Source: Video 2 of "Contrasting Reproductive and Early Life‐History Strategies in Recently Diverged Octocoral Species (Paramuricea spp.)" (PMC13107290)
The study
The authors keep colonies of two colour morphs, yellow and purple, of the gorgonian coral Paramuricea sp. from off Cape St. Vincent, southwestern Portugal, in separate aquarium tanks. They collect the eggs and embryos released there, rear the offspring at about 16 °C, and compare reproduction, embryos, larvae and settlement between the morphs.

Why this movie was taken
It is part of the qualitative description of larval behaviour at different ages. It shows the yellow morph at 4 days of age. It is a single panel, and one larva is visible in both the first and last frames. No stain or fluorescent marker is mentioned, so the colours appear to be natural. The small pale specks are not identified. No clock, scale bar or label is visible in the frames supplied, and the playback speed, magnification and exact filming set-up of this clip are not stated. It is unclear whether the camera or field of view moves.

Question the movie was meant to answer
How do larvae of the yellow morph behave at this age, in terms of body shape and any movement?

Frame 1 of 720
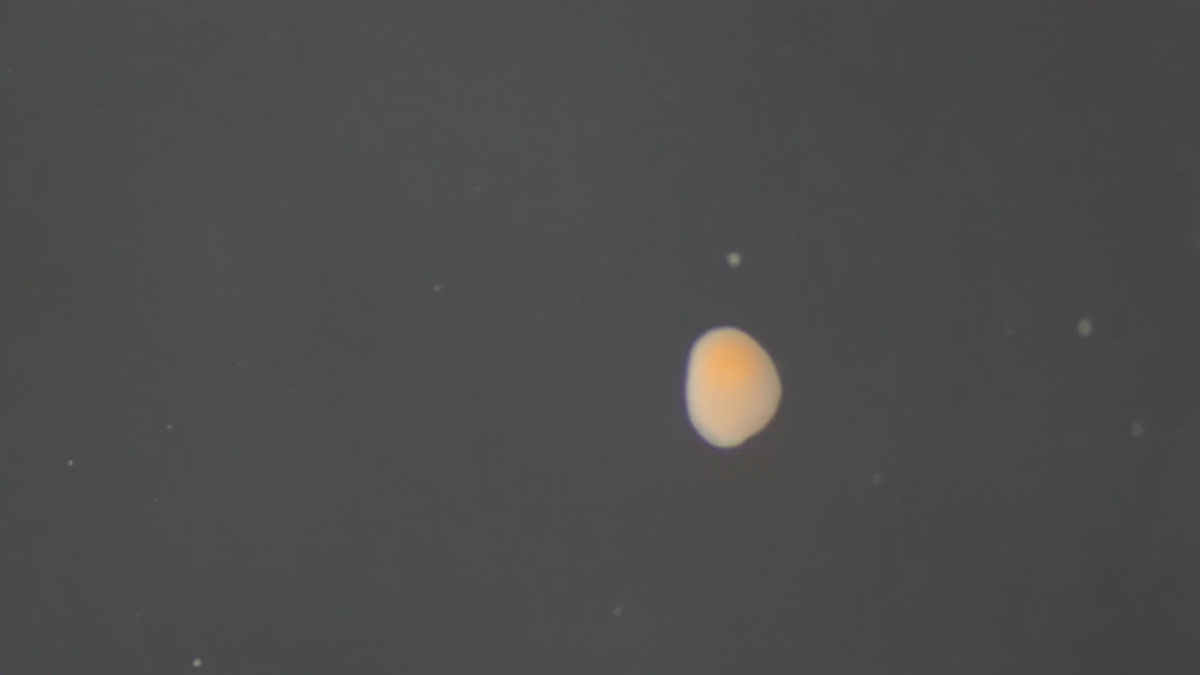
This is a four-day-old offspring of the yellow *Paramuricea* morph, at the stage when a gorgonian embryo becomes a planula, the larva that will have to find a place to settle. In other octocorals, a planula has an outer epithelium of ciliated cells around an inner, yolk-rich tissue. The beating cilia drive swimming and rotation, while slower contractile changes in the body wall bend, shorten or lengthen the larva. Such larvae usually do not feed, so the lipid and protein supplied by the mother must fuel development, swimming and the search for substrate. The movie asks how much of this motor repertoire is working at day 4.

At this moment the larva is compact and ovoid, not drawn out into the slender form typical of a mature, crawling or swimming planula. Its outline is smooth but asymmetric, bulging on one flank with a shallow indentation near the paler end. That could be a contraction in progress, or simply a body not yet fully shaped. Natural pigment is concentrated toward the opposite end, probably where yolk or carotenoid-rich inner tissue is thickest or lies nearest the viewer, though this alone does not identify the front end. Cilia are not resolved, and one frame cannot show whether the larva is swimming, spinning or resting.

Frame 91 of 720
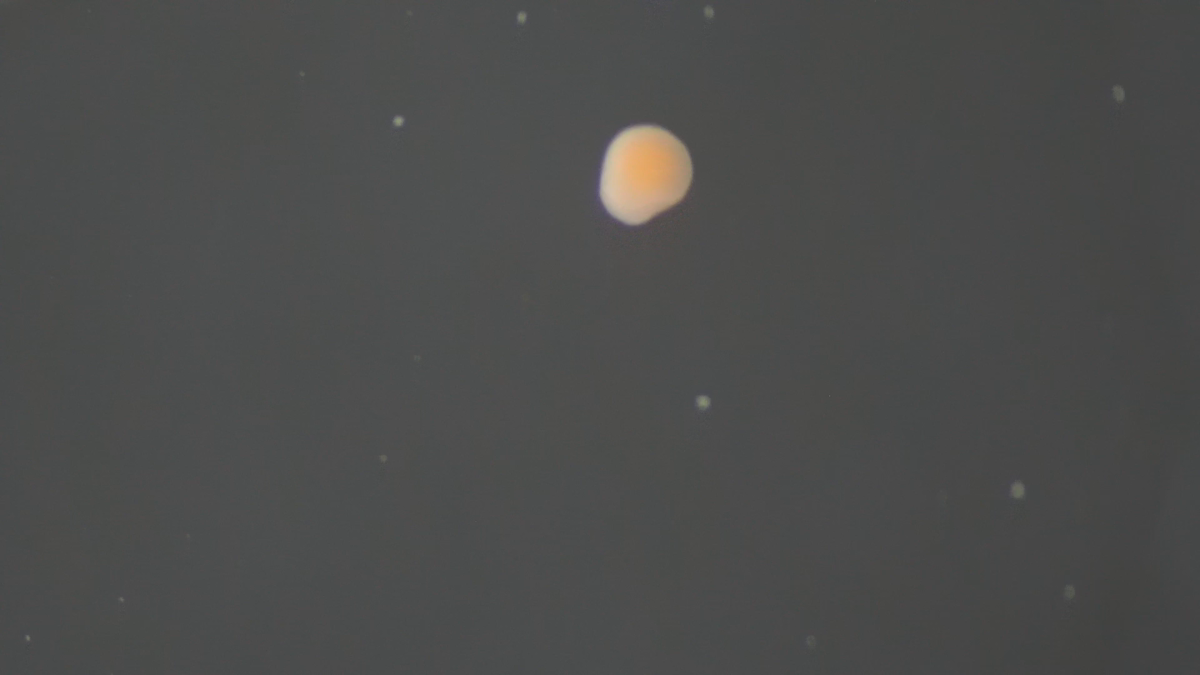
The larva is swimming under its own power, and rotating as it goes. Measured against the surrounding specks, which shift together as the field or water drifts, it covers about three body lengths, with the strongly pigmented end leading. That makes this end the functional front, probably aboral as in other cnidarian planulae. A speck in its path is pushed aside and left behind.

The bulge appears first on one flank, then on the opposite one, then back again, with narrower profiles between. Together with a side-to-side wobble in the path, this fits rotation about the long axis and a roughly helical course, presumably driven by obliquely beating cilia, which remain unresolved. My earlier suggestion of a contraction now looks less likely, because turning a fixed, lopsided body explains most of the shape changes.

Late in the interval, in-plane progress nearly stops while the body looks rounder and its pigmented area more central. The larva has probably tilted toward the viewer, rather than stopped or contracted.

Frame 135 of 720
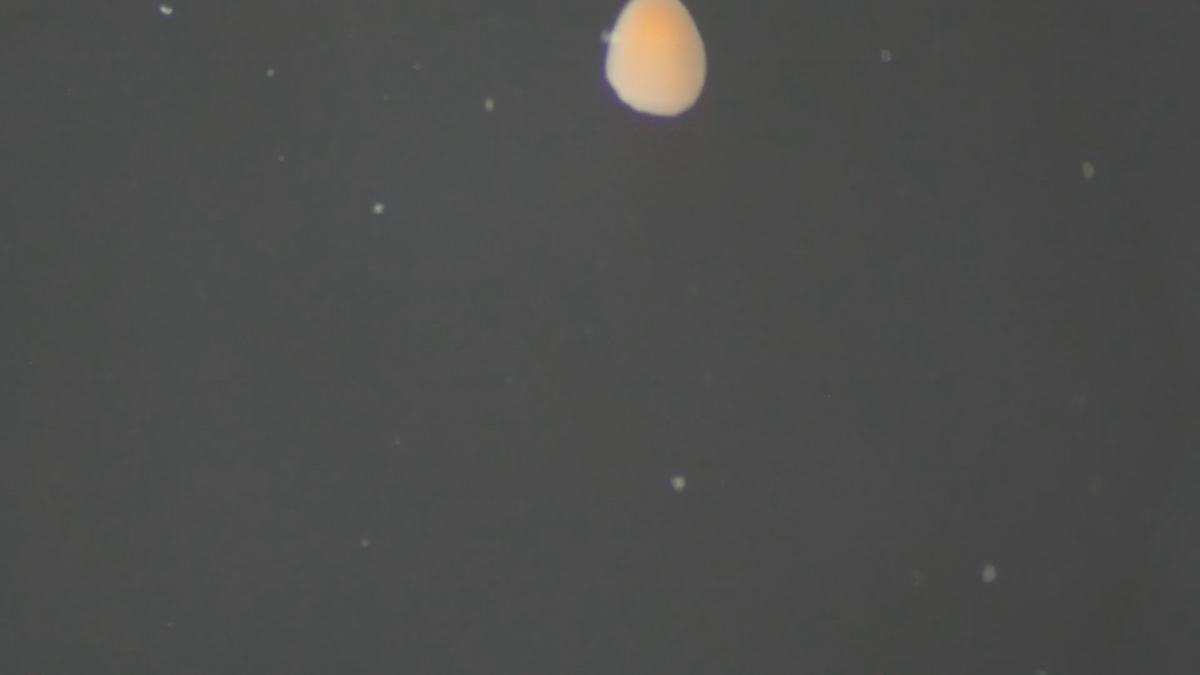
The larva keeps swimming pigmented end first and makes about 1.7 more body lengths against the drifting specks. It advances, slows, then moves on as the body lengthens into an egg shape and the pigment returns to the leading end. The profile grows longer by about a quarter, yet becomes slightly wider rather than thinner. That argues against simple stretching at constant volume and supports the earlier reading of a tilted larva swinging back into the plane.

The pale rear, first a narrow lobe indented on both sides, becomes broad and smooth, with the bulge on one flank. The larva showed nearly the same broad, one-sided outline about 90 frames earlier, one turn ago if the bulge marks its rotation. A lopsided body of fixed shape would return to the same outline on each turn, so rotation explains the change better than a relaxing body wall.

Ahead, one speck is displaced sideways as the front arrives and ends up beside the flank. Contact or cilia-driven flow could explain that, and nothing suggests capture or feeding.

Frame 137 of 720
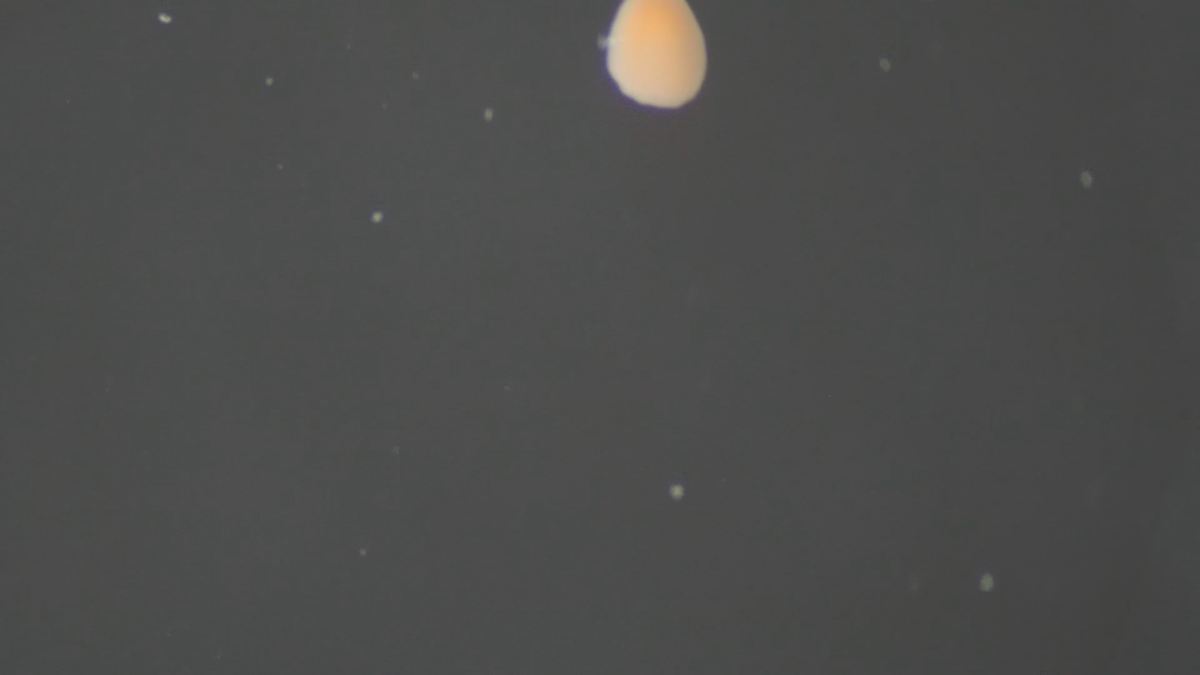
The larva is still swimming pigmented end first, and over these two frames it gains a little more than a tenth of a body length on the drifting specks. The specks shift backward together while its pale rear moves forward, so the displacement combines field or water drift with the larva's own propulsion. Nearly all of it comes in a single step, after which the specks halt too. That suggests uneven frame timing rather than a pause in ciliary beating.

The rear keeps its broad, slightly flattened outline, and the body width barely changes, so no contraction or turn is evident. The leading end is now outside the view, so total length can no longer be judged.

The speck beside the flank is not carried along. It slips backward almost as fast as the free specks, which argues against firm attachment and suits passive passage through water moved by the larva, though cilia remain unresolved.

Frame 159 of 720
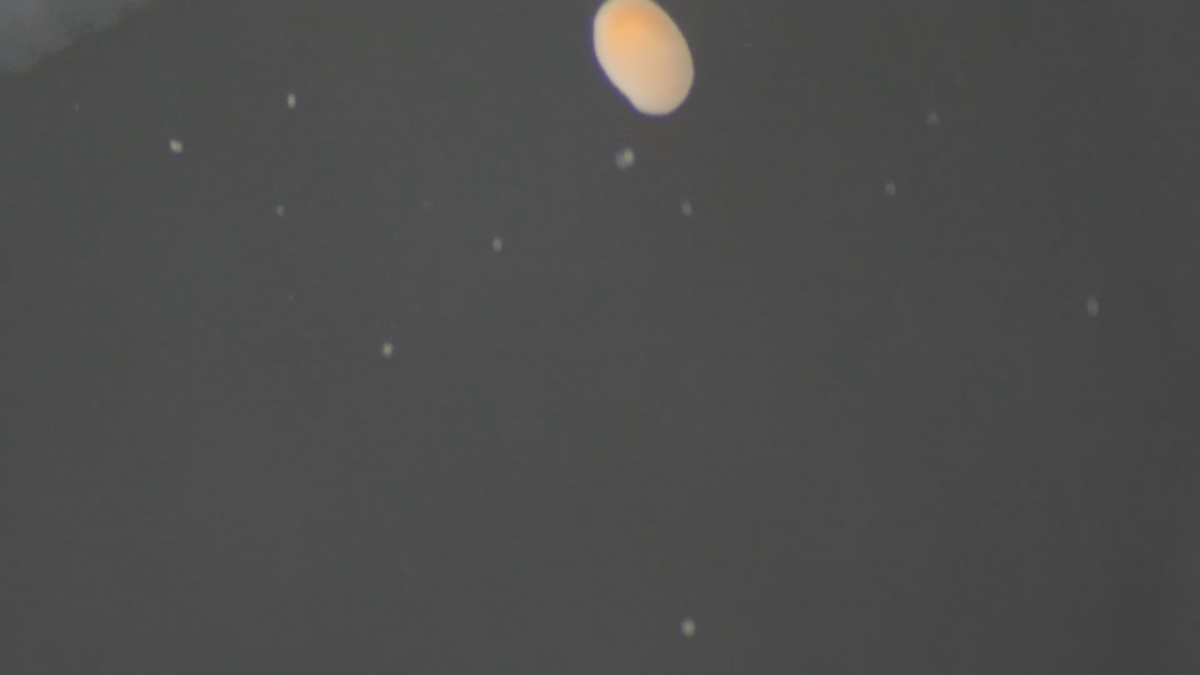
The larva swims on steadily, pigmented end first, gaining about one body length on the free specks without an obvious stall. Its body swings so that the long axis lies obliquely to its recent path, and the broad, flattened rear becomes a narrower, rounded taper with one flatter flank. It took on the same oblique, tapered look about 94 frames earlier, after the same broad-reared outline. The continued rotation and wobble of a lopsided body therefore explains this better than a body-wall contraction or the start of a new turn.

The flank speck shifts forward slightly and inward behind the larva, then separates completely and keeps pace with the free specks. It was therefore not firmly attached, and brief contact or local flow around the ciliated body probably moved it. A second, dimmer speck emerges from beneath or above the rear almost undisturbed, suggesting that it lies at another depth.

The larva's late apparent retreat is a shift of the whole field, since all the specks jump further the same way. An unidentified pale mass enters ahead, but the larva has not contacted it.

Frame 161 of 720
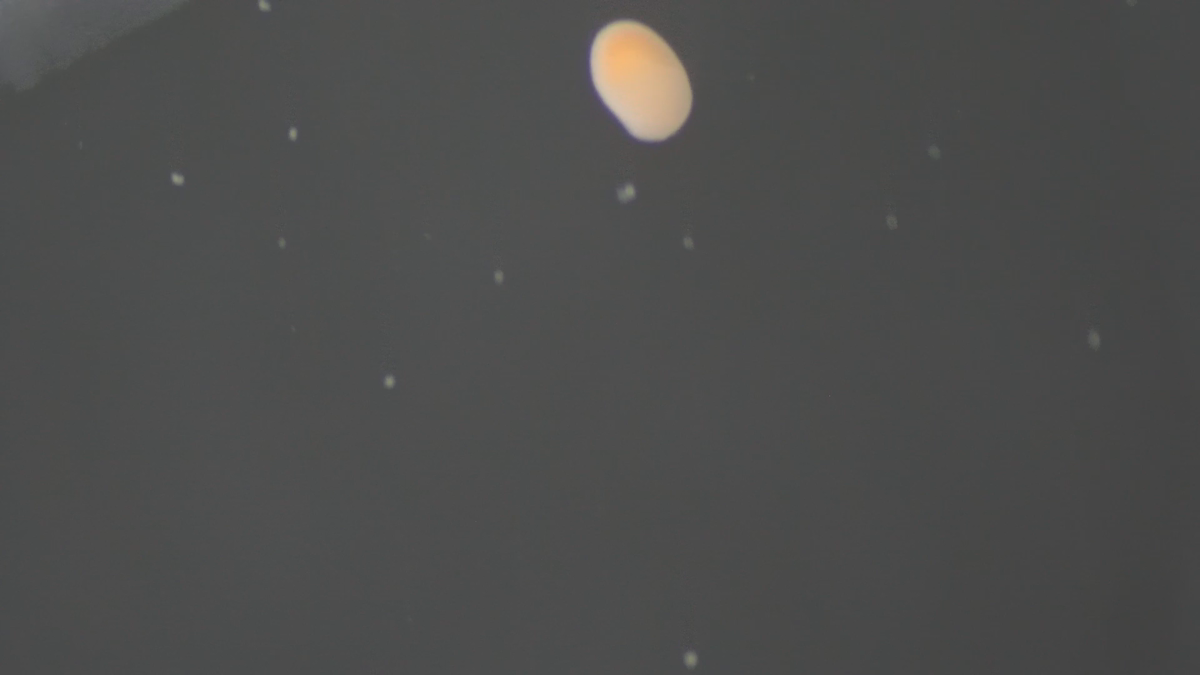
The larva is still swimming pigmented end first, gaining only about a twentieth of a body length on the free specks. Larva and specks all shift backward, the larva by less, so its apparent retreat is again field or water drift partly offset by its own propulsion, presumably ciliary.

The whole body is back in view, showing a plump egg shape about 1.5 times as long as wide, with pigment toward the broad front. The pale rear and flatter flank keep their form and orientation, so no new turn, rotation or contraction is evident over this short interval.

The speck just behind the larva moves with the free specks as the gap widens slightly, supporting its complete release and showing no detectable tow in the wake. The unidentified pale mass remains well separated from the larva.

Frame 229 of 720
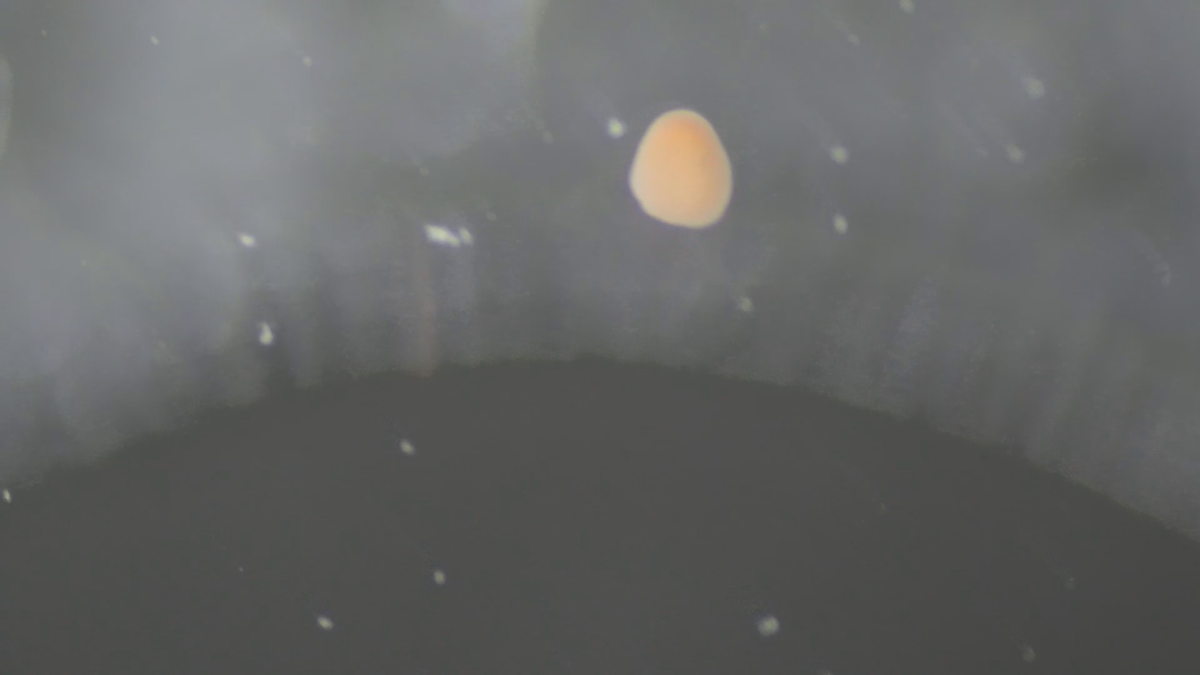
The larva keeps swimming pigmented end first along a winding, probably helical course, gaining about three body lengths on the speck it left behind. It first travels obliquely, then swings by roughly 35-40° as its long axis turns with it. The axis has now swung out and back in the same way about every 90 frames since the start, so this is better read as one arc of a repeating helix than as a new turn.

Its bulge moves from one flank to the other, through a smooth, nearly symmetric ellipsoid, while the pigment patch shifts from off-centre toward the midline. The bulge has reappeared on the same flank at that interval too, so body spin and wobble keep step, as expected if obliquely beating cilia (unresolved here) turn a lopsided body while driving it forward. The apparent width rises and falls by about 15% twice per turn, which suggests that the larva is somewhat flattened in cross-section. That can account for the broad and slender profiles without contraction.

The pale mass proves to be a broad, curved border, probably part of the vessel or background. The larva crosses its image without slowing lastingly or deflecting at the edge, so no contact or substrate probing is evident.

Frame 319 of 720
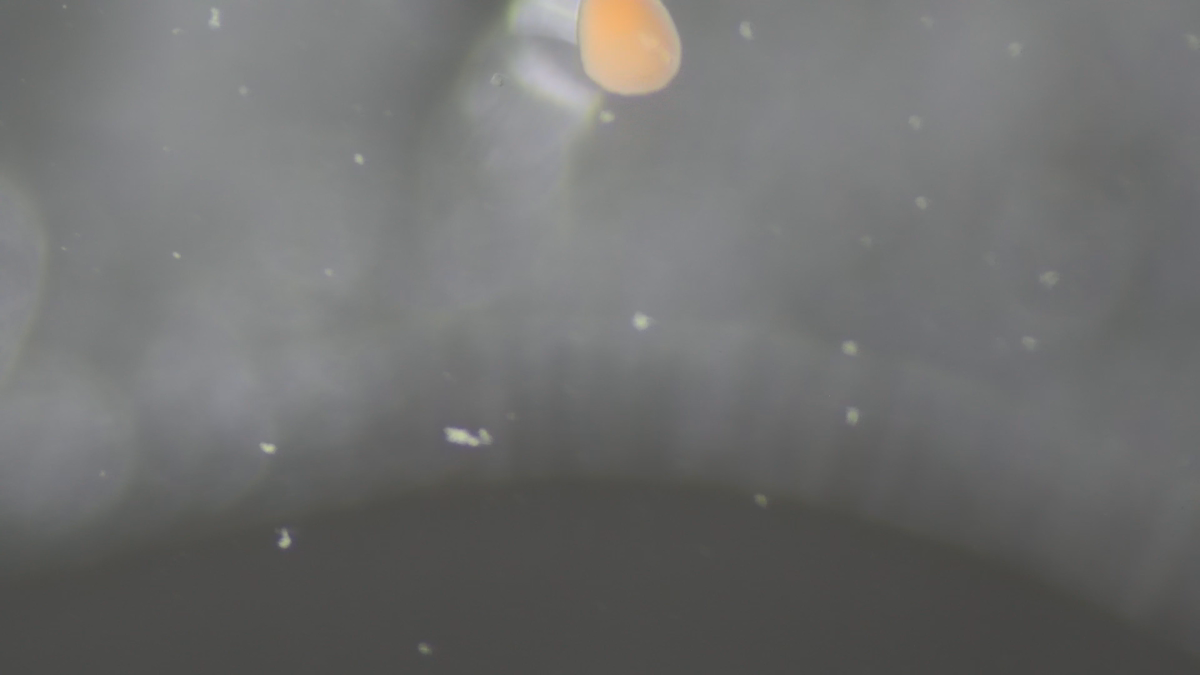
The larva keeps swimming pigmented end first and gains nearly three body lengths on the free specks. It starts fast, slows to about half that pace in mid-interval, then picks up again. Its long axis swings obliquely, its path veers to the same side, and both then return toward the original heading, another turn of the repeating helical course.

During the slow phase the body looks rounder and its pigment more central, then a pinched pale rear appears and gives way to a smooth egg shape. The larva went through this same sequence, with the same slowing, about 185 frames ago, two turns earlier; one turn ago the rounding was weaker. A lopsided larva that tips its front out of the image plane as it spins, presumably under ciliary drive, would look like this. Much of the slowing may then be travel along the line of sight. A contraction timed exactly to the spin is a less likely explanation.

A small speck shifts inward behind the passing rear but stays behind, probably moved by local flow or brief contact. A larger particle overlaps the front and remains visible over the body without stopping the larva, so neither capture nor attachment is evident.

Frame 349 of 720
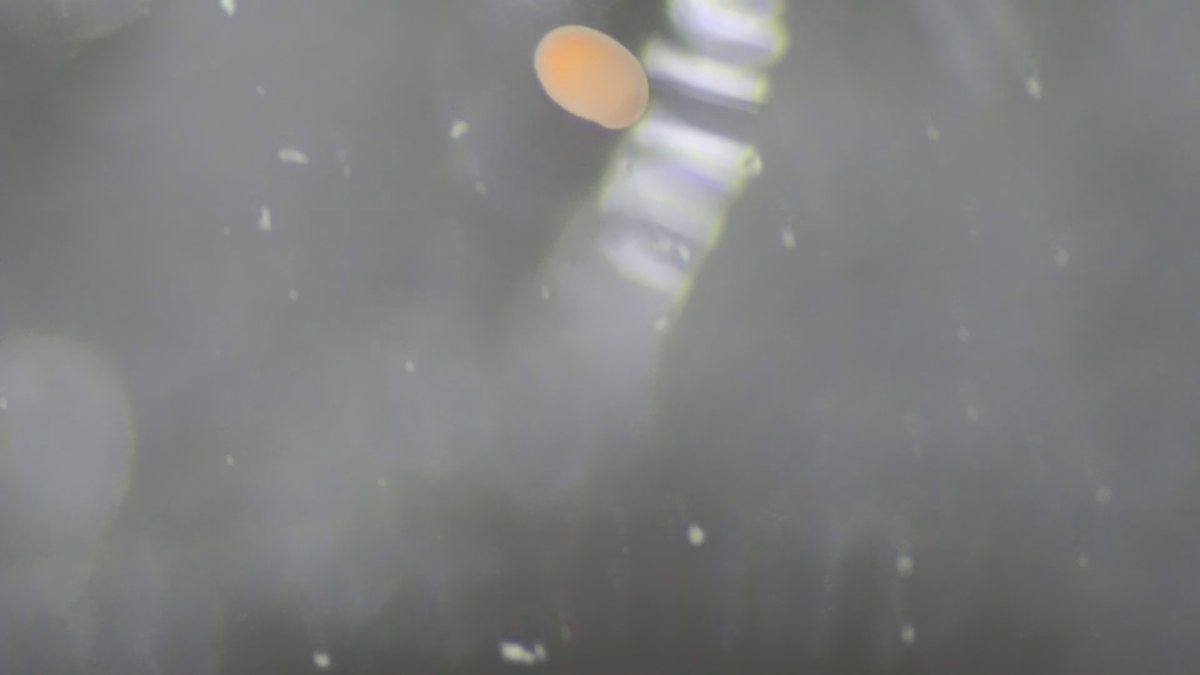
The larva slows, pivots and swims off on a more oblique course, still pigmented end first, gaining about 1.6 body lengths on the free specks overall. The long axis swings toward one side and ends roughly 45° off its starting orientation, while the path veers the same way but less sharply. An outward swing is due at this point of the turn, so it could be another helical arc, but the axis leans further to that side than it did at the same point one turn earlier, which leaves a true change of course possible. Its progress comes in short bursts, but the specks also jump abruptly here, so the bursts may reflect uneven field motion or frame timing rather than stop-and-go swimming.

The body looks squat, with one flank flattened; later it is a longer ellipsoid, with a small notch on the opposite side near the paler rear. The larva showed the same slender, oblique profile about 94 and 188 frames before, so rotation of a lopsided body, presumably under ciliary drive, explains it well.

The particle that overlapped the front appears to be the one left behind the rear, which further argues against capture or adhesion. The larva passes over the striped background without visible probing.

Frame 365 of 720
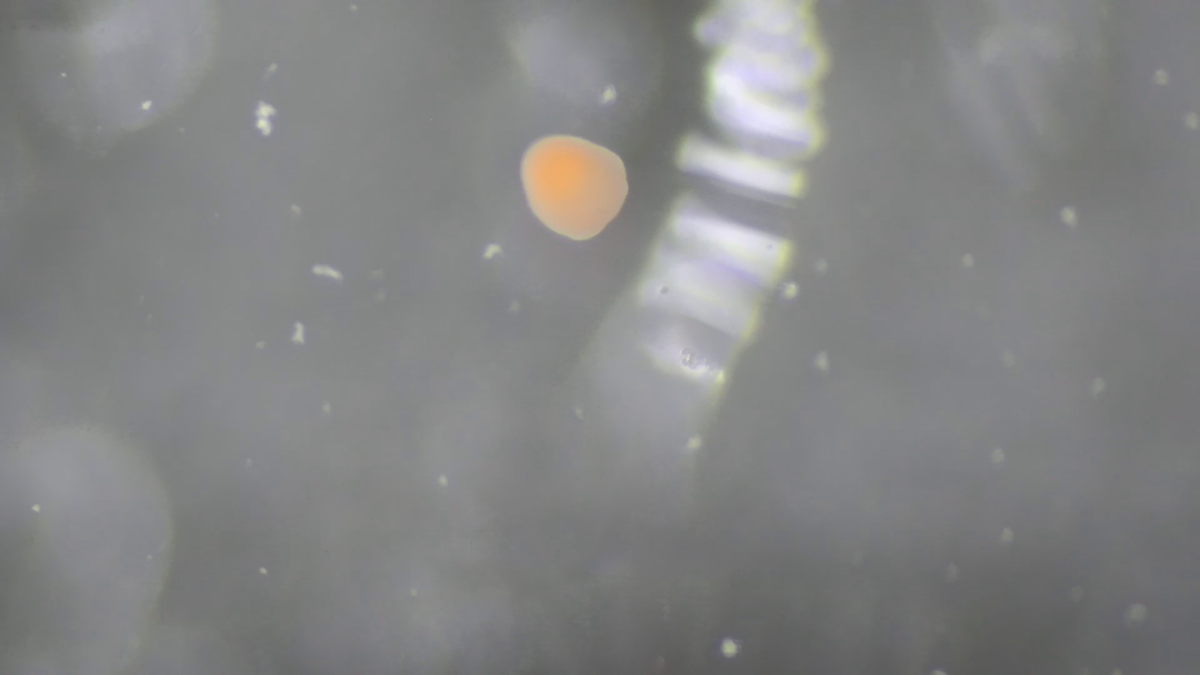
The larva swims on as its body turns squat, gaining a little under half a body length on the free specks, mostly toward the side its pigmented front faces. It appears to advance in one jump and then lose part of the gain. The specks and the out-of-focus background do not shift in step here, however, and the pace averaged across the neighbouring frames is normal, so this need be neither a stall nor backward swimming. The sideways gain continues the oblique course.

The profile shortens by roughly 12% and widens by about a sixth, changing from an ellipsoid to a rounded triangle with a flattened, cornered rear, while the pigment lies nearer the centre. Tilt alone would not widen it, but rotation that exposes the broader face of a flattened, lopsided body would. The larva showed much the same outline about 188 frames earlier, two turns ago, so a body-wall shortening is not needed to explain it. A clear gap opens from the striped edge, with no sign of adhesion or probing.

